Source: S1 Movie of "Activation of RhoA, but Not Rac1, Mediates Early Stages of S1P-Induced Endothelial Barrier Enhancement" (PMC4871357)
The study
The authors use confluent cultures of human endothelial cells to model the vessel-wall barrier, and test what the small GTPases Rac1 and RhoA do in the barrier response to the lipid sphingosine-1-phosphate (S1P).

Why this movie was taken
To follow RhoA activity over time in a single living cell before and after S1P. A human umbilical vein endothelial cell (HUVEC) expresses the RhoA FLARE.sc FRET biosensor. Top panel: CFP channel (cyan). Middle: YFP (FRET) channel (yellow). Bottom: YFP:CFP ratio in false colour, reporting active, GTP-bound RhoA; no colour scale is shown in the frames seen, but warm colours presumably mean a higher ratio. The ratio images were background-subtracted, smoothed and thresholded. Confocal, 63X objective, 37°C. Frames are 1 min apart, with the clock printed at bottom left, from -4 to 25 min. S1P (2 µM) is added at 0 min; an "S1P" label is printed in the top panel of the last frame. No scale bar is seen.

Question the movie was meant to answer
Does RhoA activity in the cell change after S1P, and if so, when and where?

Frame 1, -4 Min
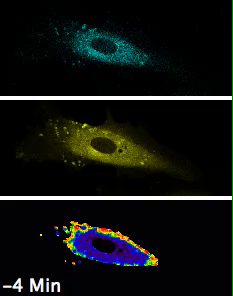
This endothelial cell, probably one of a confluent sheet whose neighbours carry little or no sensor, balances actomyosin tension against adhesion to keep the barrier closed. A very dim sensor-positive area below it may be a weakly expressing neighbour. RhoA is one control on that balance: exchange factors load it with GTP, GAPs switch it off, and RhoGDI holds inactive RhoA in the cytosol. At the membrane, active RhoA drives ROCK, myosin contraction and formin-based actin assembly. In the sensor, RhoA-GTP binds a tethered effector domain, bringing CFP and YFP together and raising the ratio. S1P is known to act through Gi-coupled receptors toward Rac1 and through G12/13-coupled receptors toward RhoA, so the experiment asks whether and where RhoA responds.

Four minutes before S1P, the sensor fills the cytoplasm and is largely absent from the nucleus, as expected for GDI-bound RhoA. The ratio is low around the nucleus and higher at the rim, especially along one long flank and at both ends, suggesting basal RhoA activity near the periphery. However, YFP shows thin cell extensions beyond the thresholded ratio area, so this rim is partly the mask's edge, where weak CFP can inflate the ratio, a known artefact of thin cell margins (PMC8418531). Bright puncta near the broad end are probably vesicles or sensor aggregates. Changes from this baseline will be more informative than the rim itself.

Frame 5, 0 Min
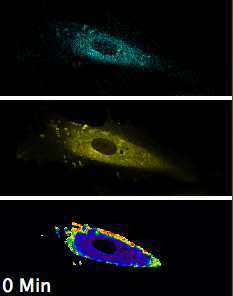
RhoA in this unstimulated cell holds a nearly steady pattern up to S1P addition, as expected if exchange factors and GAPs are in balance: the ratio stays low around the nucleus and high along the same long flank. Within that pattern, the tapered tip eases in steps from high to intermediate, with its clearest drop between -2 and -1 min, and stays lower at 0. The broad end only dips at -1 min and has largely recovered by 0, so there it is fluctuation rather than a lasting change. Basal RhoA activity may have eased at the tip, but a small focus shift is at least as likely, because the bright spot near the tip fades and a faint process beside the opposite flank sharpens over the same minutes.

The flank's persistence fits sustained local RhoA activity, perhaps at a contact or contractile edge. Its one-sidedness also fits a fixed CFP-YFP offset, so persistence alone cannot settle it. The cell neither retracts nor spreads clearly, so tension and adhesion appear balanced. A convincing S1P response must exceed this drift, ideally by raising the ratio in the interior, away from the mask edge.

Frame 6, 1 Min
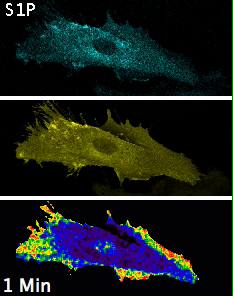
The cell has not spread within a minute of S1P. The focal plane has most likely dropped toward its base, probably as S1P was added, because the spike on the upper flank, the broad end's margin and the tapered tip were already faintly present in YFP at 0 min. What emerges is the cell's adherent footprint: thin lamellae and fine fibres, probably retraction fibres or filopodia anchored to the substrate. The nucleus looks less empty because sensor below it now contributes, and its ratio speckles are probably noise.

The ratio is high across the broad end and in marginal bands on both flanks, but low through most of the cell body. Rapid G12/13-driven RhoA activation at the periphery would fit, but so would basal activity or weak-CFP bias in thin lamellae excluded by the earlier mask. The formerly high flank is now mostly low, so its earlier signal was probably an optical edge effect rather than sustained RhoA activity. A response requires further change in this plane.

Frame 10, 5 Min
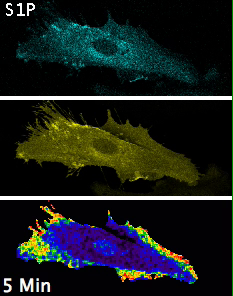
RhoA activity shows no clear further rise between 1 and 5 min of S1P. In this now-stable focal plane, the ratio stays high in the thin margins and low through the cell body. The broad end flickers, strongest near 3 min, without a lasting trend, and the nuclear speckles fade, as expected of noise or slight focus drift. The jump at 1 min could still be a fast, sustained RhoA response, since lysates of these cells show RhoA-GTP rising within 30 s of S1P and staying up for 10 min (PMC4320108), but the refocusing remains the simpler explanation for this cell.

The membrane is more active than the sensor. At the small lamella below the nucleus, next to the cell-free gap, the straight bright margin breaks up from about 2 to 3 min and by 5 min forms a thicker, curved ridge, probably a ruffle folding back. From 4 min the cell also pushes a thin arc of membrane into the gap on the ridge's tapered-end side, the first clear protrusion. The ridge is bright in both CFP and YFP, and the ratio along it is patchy rather than raised, so it reflects piled-up membrane and cytoplasm more than RhoA activation. Rac1-driven actin assembly could produce both, but Rac1 is not measured here, and such edges can also move spontaneously.

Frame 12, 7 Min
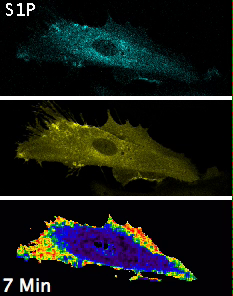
The cell is extending the lamella below its nucleus. Between 5 and 7 min, the lamella's edge advances toward the broad end into the cell-free gap, while the irregular ruffle becomes a longer, smoother arc. Actin assembly probably drives both, and Rac1 would fit, but the sensor cannot show it.

RhoA gives no convincing new response. At 7 min the ratio jumps across the broad end and the upper flank's band widens inward, but this coincides with an abrupt focus shift, probably upward: the nucleus empties, sensor-free vacuoles appear beside it, the flank's dark slit fills in, and basal fibres dim. CFP fades most in the thin regions whose ratio rises, as weak-CFP bias predicts, although local RhoA activation there cannot be excluded. By contrast, the arc, where sensor is concentrated, is partly low in ratio, and so is the thick cell body. Most of the new lamella falls below the threshold, so its RhoA activity goes unmeasured.

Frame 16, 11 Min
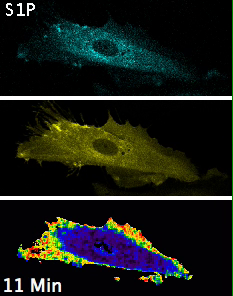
The cell completes a second phase of protrusion, filling in the lamella below its nucleus. From about 8 min the smooth, sensor-rich arc breaks into patches while thin membrane advances past it. By 10-11 min the concave edge is broad and convex, leaving only soft patches behind the front. The ridge has probably flattened or moved rearward as actin assembly pushed the edge out; Rac1 would fit, but is unmeasured. The lamella also widens toward the broad end and narrows the gap to the dim, sensor-positive area below, possibly a weakly expressing neighbour. On the upper flank near the tapered end, a second, smaller bulge begins to push out by 10-11 min.

RhoA shows no matching change: the cell body stays low and the broad end and upper flank stay high, with only flicker. Holes in the broad end's mask, bordered by some of the highest ratios, support weak-CFP bias there. Yet the CFP-dim nucleus stays mostly low, so genuine peripheral RhoA activity remains possible. The lamella's few measurable patches are too mixed to interpret.

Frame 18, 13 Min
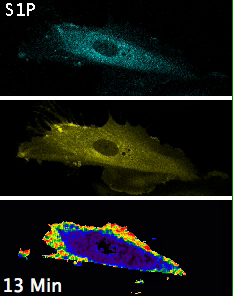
The cell pushes its lamella farther into the gap, mostly between 11 and 12 min, when its area grows by nearly a quarter, then slows. Most of the small patches behind the front merge or fade, but one soft, sensor-rich patch persists toward the tapered end, probably a thicker part of the lamella. Around it lies a broad, thin sheet with a fine sensor-rich rim at 13 min, as expected if actin assembly now acts at the edge. The front reaches, and appears to overlap, the dim possible neighbour, which would help close the gap, though no junction is visible and the front now nears the edge of the field. On the upper flank, the second bulge keeps growing and a small ruffle brightens beside it by 13 min.

The broad end begins to pull back. The membrane webs between its fibres withdraw into concave bays from about 12 min while the fibres stay anchored as probable retraction fibres and the far tip hardly moves. Contraction or weakened protrusion could do this. RhoA activity is a candidate, because the ratio there was high beforehand, but thin-margin bias remains. The broad end then drops out of the ratio area except for an island at its far tip. Withdrawal explains only part of that loss: CFP also fades where the cell is thin but not in the thick cell body, so a further upward focus shift is likelier than bleaching. The lamella remains almost unmeasured.

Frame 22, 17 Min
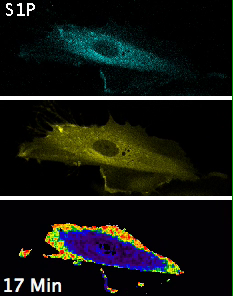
The cell now changes shape in three places. The lamella below the nucleus stops widening, and its side facing the broad end reshapes into a ridge; most of its lower front lies at the edge of the field, so any further advance there is unseen. From 14 min this side thickens with sensor in YFP, and by 15 min the ridge is visible in CFP too. By 17 min the formerly rounded side is nearly straight: its middle has pulled in slightly while the lower corner has filled out. Membrane is probably folding up as edge tension or local actin contraction outweighs protrusion, but neither is measured. On the upper flank near the tapered end, the small ruffle fades by 16 min while the bulge grows steadily into a thin lobe. The broad end meanwhile keeps withdrawing between its fibres, deepening the bays. The cell thus protrudes near the tapered end as its broad end retracts.

The ridge gives a useful RhoA readout because its CFP clears the threshold. Its straight side is mostly low in ratio, while the lower corner is mixed to high. A cell edge therefore need not read high, which strengthens the weak-CFP explanation for the thin margins, and the slight withdrawal shows no detectable RhoA rise. Elsewhere, the low cell body and high margins only flicker, so at 17 min no new S1P response is evident.

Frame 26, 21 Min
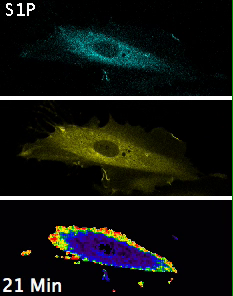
The cell extends its lobe on the upper flank near the tapered end, which has been growing throughout and spreads fastest between 19 and 20 min; a narrow ruffle appears on its edge at 20 and sharpens by 21. Above the nucleus, a second small lobe starts from the same flank at about 19 min. Local actin assembly probably drives both. At the broad end the cell goes on retracting, leaving thin, beaded fibres behind and drawing its margin toward the body. On the lower lamella, the ridge broadens and bends by 19 min, sharpens and thins at 20, and by 21 has split into two fine folds beside the cell body. The outer fold still lies near the former edge, so that side has folded rather than clearly retracted. The sensor-rich rim at the lower corner fades into a ragged, dim margin, and the lower front may have withdrawn slightly.

The ridge's ratio follows its brightness. At 18-19 min, when it is broad and CFP-poor, nearly half of its side reads high; at 20-21 min, when it is sharp and CFP-rich, almost none does. This brief rise is therefore better explained by weak CFP than by RhoA. The new flank ruffle also reads mostly low. The flank's high-ratio band narrows and the tapered tip leaves the measured area without matching retraction there, again fitting falling CFP signal rather than RhoA switching off. The cell body stays low, with no late S1P response evident.

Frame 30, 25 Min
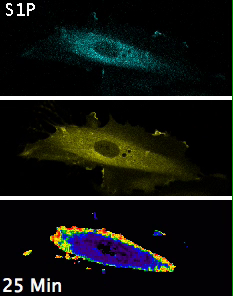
The cell keeps building and folding local protrusions while its broad end draws in. Above the nucleus, the small lobe goes on lengthening and folds a ruffle at its tip, sharpest by 25 min. Near the tapered end, the earlier ruffle extends along the lobe's edge by 22-23 min and a second one appears on its outer corner at 23; the first then compacts into a clump as the lobe stops growing and recedes slightly. On the lower margin between the broad end and the lamella, a new small ruffle emerges from 23 min. The lamella's folds merge into one straight edge by 23-24 min and thin; that side stays close to its earlier position, so any net withdrawal is small. The broad end has lost roughly a third of its area since 11 min and narrows toward an almost fixed tip, as expected of contraction or lost protrusion around an anchored site.

The flank ruffles stay mostly low to mixed in ratio and the cell body stays low. The flank strip that read high before S1P and low at 1 min reads high again, as the vacuoles and dark nucleus of the earlier plane have returned. CFP has dimmed in the thin regions but not in the thick cell body, which points to the focal plane drifting back up rather than bleaching. Through 25 min, this cell therefore shows no convincing sustained RhoA response to S1P. A response under a minute, in unmeasured thin lamellae, or hidden by the 1-min refocus remains possible.

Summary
RhoA in an endothelial cell cycles between an inactive, largely cytosolic form and an active membrane form that drives contraction. S1P receptors are known to signal to both RhoA and Rac1. Before S1P (-4 to 0 min), the sensor ratio is low around the nucleus and higher at the rim. At 1 min, the adherent footprint comes into view, with high ratios at the broad end and in marginal bands. Refocusing is the likeliest reason, because much of that footprint was already faint in YFP at 0 min. The thick cell body stays low through 25 min.

Meanwhile the cell remodels its edge and shifts its shape. It ruffles below the nucleus by 5 min, then extends a lamella into the gap until about 13 min, fastest at 11-12 min. One side of the lamella folds into a ridge at 14-17 min, which then splits and thins with little net withdrawal. A second lobe grows on the upper flank near the tapered end from about 11 to 22 min, and a smaller one above the nucleus from 19 min. From about 12 min the broad end retracts between its fibres. Actin assembly probably powers the protrusion; in HUVECs, lamellipodia depend on both Rac1 and myosin II (PMC4320108), neither of which is measured here.

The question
The movie answers only partly. The candidate response is the extensive high ratio at 1 min at the broad end and both flanks. Taken at face value, this would be rapid, sustained peripheral RhoA activation, and the timing is plausible: in HUVEC lysates, S1P raises RhoA-GTP about 3.5-fold within 30 s, lasting at least 10 min (PMC4320108). However, it coincides with refocusing and lies mostly where CFP is weak, a known source of false edge gradients (PMC8418531), so it is not convincing by itself. The same place tells the story best: about three quarters of the upper-flank strip reads high just before S1P, almost none at 1-11 min, and about three quarters again at 25 min, as the focal plane drops and then drifts back. CFP holds steady in the thick cell body while it falls in thin regions, which argues against bleaching. The cell body shows no rise at any time, which argues against a large cell-wide response. Faster changes, changes hidden by the refocus, or changes in unmeasured thin lamellae remain possible.

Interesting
1. Sharp, sensor-rich folds read mostly low at 17, 21 and 25 min while thin margins read high, and the ridge briefly turns mixed at 18-19 min when its CFP weakens. RhoA may be little active in ruffles, although fibroblast work links RhoA to ruffling (PMC4766498), or the ratio may follow signal strength. The ridge favours the second. An effector-binding-dead sensor and a membrane marker would separate these.

2. The lamella and flank lobe advance and fold after S1P. In HUVECs, S1P raises protrusion within 5 min and slows withdrawal later (PMC4320108). I am confident of the movement here, but not that S1P caused it. Longer baselines, vehicle controls, a Rac1 sensor and Rac1 or ROCK inhibition would test this.

3. The broad end loses roughly a third of its area from 11 to 25 min, leaving fibres and an almost fixed tip. Its ratio was high before it withdrew, and in endothelial cells treated with nocodazole, zones of RhoA activation precede contraction (PMC4857094). RhoA-driven retraction is therefore possible. I am confident of the retraction but not of its cause, because that region was also thin and CFP-poor. Basal-plane imaging of paxillin and myosin, with focus locked, could decide.

